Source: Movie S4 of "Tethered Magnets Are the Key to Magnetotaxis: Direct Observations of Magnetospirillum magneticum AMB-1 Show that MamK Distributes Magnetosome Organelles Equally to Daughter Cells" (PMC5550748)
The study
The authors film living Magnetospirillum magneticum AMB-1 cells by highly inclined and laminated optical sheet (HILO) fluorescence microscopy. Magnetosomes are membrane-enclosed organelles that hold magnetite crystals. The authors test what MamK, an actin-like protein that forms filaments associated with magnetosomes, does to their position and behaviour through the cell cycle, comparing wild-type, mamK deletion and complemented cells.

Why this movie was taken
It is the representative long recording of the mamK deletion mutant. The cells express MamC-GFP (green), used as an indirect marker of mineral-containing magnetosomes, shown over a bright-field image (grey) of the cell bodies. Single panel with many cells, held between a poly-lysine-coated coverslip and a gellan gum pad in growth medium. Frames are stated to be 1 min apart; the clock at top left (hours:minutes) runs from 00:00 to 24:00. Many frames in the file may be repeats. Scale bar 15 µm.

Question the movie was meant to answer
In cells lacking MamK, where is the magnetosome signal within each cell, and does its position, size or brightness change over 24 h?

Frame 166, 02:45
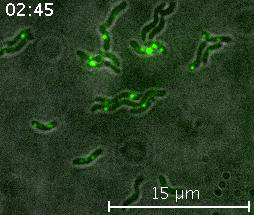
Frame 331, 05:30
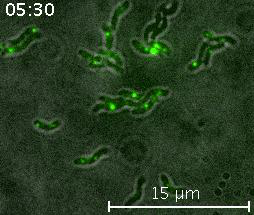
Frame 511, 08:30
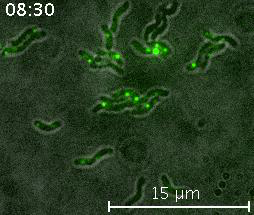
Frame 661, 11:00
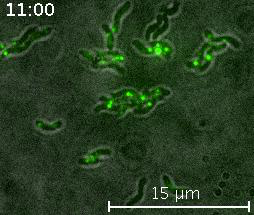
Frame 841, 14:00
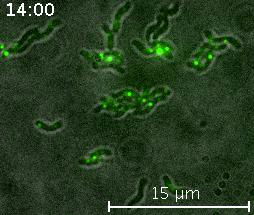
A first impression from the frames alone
The largest focus takes up its satellites one after another, like coarsening. Frames show: after 02:45 several satellites surround the main focus. The upper one stops being separable around 13:00, the right-hand one draws in and becomes one with the main focus by about 19:30, and the final focus is larger and brighter than at the start. Inference: several losses of separate satellites in one direction, with no lasting release of a large piece, would fit clusters attracting each other, possibly by magnetic forces between crystals once the MamK scaffold is gone. Cells sliding over one another could give the same picture, and the saturated centre can swallow near spots optically.

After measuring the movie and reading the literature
Bright spot seems to swallow its neighbours
In bacteria lacking the MamK scaffold, the brightest magnetosome spot seems to absorb three small neighbours over a day, but tracking shows that two of the three stay apart, while the third comes so close that the overexposed image cannot say whether it joins.

What cannot be tested comes first. The movie has one focal plane, saturated foci and no magnetite-free control, so neither magnetic attraction nor the cell that owns each focus can be tested directly.

The reader saw a large MamC-GFP focus in a mamK-deletion cell take up its satellites one after another. Part of this is real. Three satellites surround the focus from 02:45, the right one draws in, and the focus ends larger and brighter. But only 1 of 3 satellites behaves as described.

The left satellite is tracked in every frame and recedes, 7.4 to 10.7 px. The upper one, said to be lost near 13:00, dims in place about 6 px away, falls behind, and is bright again 9 px away at 20 h. Its identity through the dim period rests on position. The right one closes from 11.5 px at 4 h to 6.0 at 18 h. A fit to the clipped image still needs it at its tracked place at 14-18 h; by 22-24 h a fit started on the opposite side does equally well. Whether it joins, touches or lies above the main focus is therefore undecided.

The satellites also arrive in a single step. Between two distinct frames the right sister cell jumps on to the left cell's end and local green signal rises by roughly half. Cell overlap must be considered from then on.

Between 6 and 18 h, before saturation confuses the centres, the right and upper spots move 4.4 and 3.3 px rightwards, close to the neighbouring dark pair (3.6 px); the main focus moves 10.0 px and the left satellite 6.4 px. The main focus does most of the travelling. Elongation and sliding of cells could cause this; that is inference.

Attraction should speed up the approach at short range. The measured speed is 0.035-0.051 µm/h from 4 to 21 h, with at most a slight rise, but contact range is hidden. Satellite displacements are far below the paper's diffusion coefficients, yet so are those of several other foci measured here, so I make no claim from it. Green signal rises late in other groups too, so the brighter ending need not mean uptake.

The source paper already describes brightening foci in this mutant and infers accrual; modelling states that unanchored magnetosomes cluster. The figures and both supplementary figures show no satellite tracks. Sampled frames of two other movies show no clear repeat.

I judge serial coarsening unsupported: relative motion of foci in overlapping cells, dimming and saturation explain it best, about 65% likely.

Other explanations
1. Magnetic or adhesive coarsening (about 10%). For: right satellite approaches steadily, then is unresolved; focus ends larger. Against: 2 of 3 satellites separate; closing speed stays 0.035-0.051 µm/h from 4 to 21 h with only a slight rise (0.035 at 12-15 h, 0.051 at 15-18 h). Acceleration at true contact range (<0.5 µm) is untestable here; the slowing to 0.012 after 21 h is not trusted.
2. Diffusive encounter and accrual in one cell, the paper's Fig. 3B idea (about 10%, right satellite only). Against: 10 h tracks have MSD 0.0008-0.0015 µm² at 3 min, 0.005-0.010 at 60 min; 0.02-0.1 µm²/min predicts 0.24-1.2 at 3 min. But foci elsewhere here are also slow by my tracker (medians: left group 0.021, cluster 0.0048, right group 0.0023, low cell 0.0030; tracker step limited to 4 px), so the comparison with the published scale is weak.
3. Growth of signal without uptake (about 15% as sole reason for the brighter ending; likely a contributor). Summed green 36,860 (11-13 h) to 52,163 (22-24 h) here; cluster 25,080 to 42,821; right group 25,604 to 36,345. Clipping and haze forbid a budget.
4. Stage drift or repeated frames: dust is nearly still (0-1.5 px) while cells move 8-10 px, so no stage-wide shift; focus change could explain the upper spot's dimming.

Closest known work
Nearest: PMC5550748 (source, opened): same strain, marker and movie; a focus brightens and accrual is inferred; no satellite tracks. PMC3307741 (passages opened): simulations of diffusion plus magnetic interaction; states freely diffusing magnetosomes collapse into clusters; theory. PMC5059902 (passages opened): MSR-1; mamK loss gives shorter, segmented chains, mamJ loss clusters. PMC9512821 (passages opened): AMB-1 McaA prevents aggregation in a mamJ/limJ background. PMC9017866 and PMC10653835 seen only in searches. Three searches were run. What is left as new: only a possible joining of one satellite, unresolved.

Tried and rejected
Withdrawn after checking: that the right satellite demonstrably stays separate to 24 h, and that its approach slows after 21 h (the mirrored-start fit is as good). Also withdrawn: near-immobility of satellites as a lead, because foci in two other groups of this movie have similar displacements. Ellipse fitting alone: the threshold region switches between including and excluding satellites, and simulated clipped spots 0-3 px apart look almost the same. G minus R as position signal: compression makes chroma blocky; luma used. The multi-spot fit at 8 h was poor with only the right satellite added (21.9 to 21.9), since the upper spot dominated. A third cell landing at 02:45 is undecided.

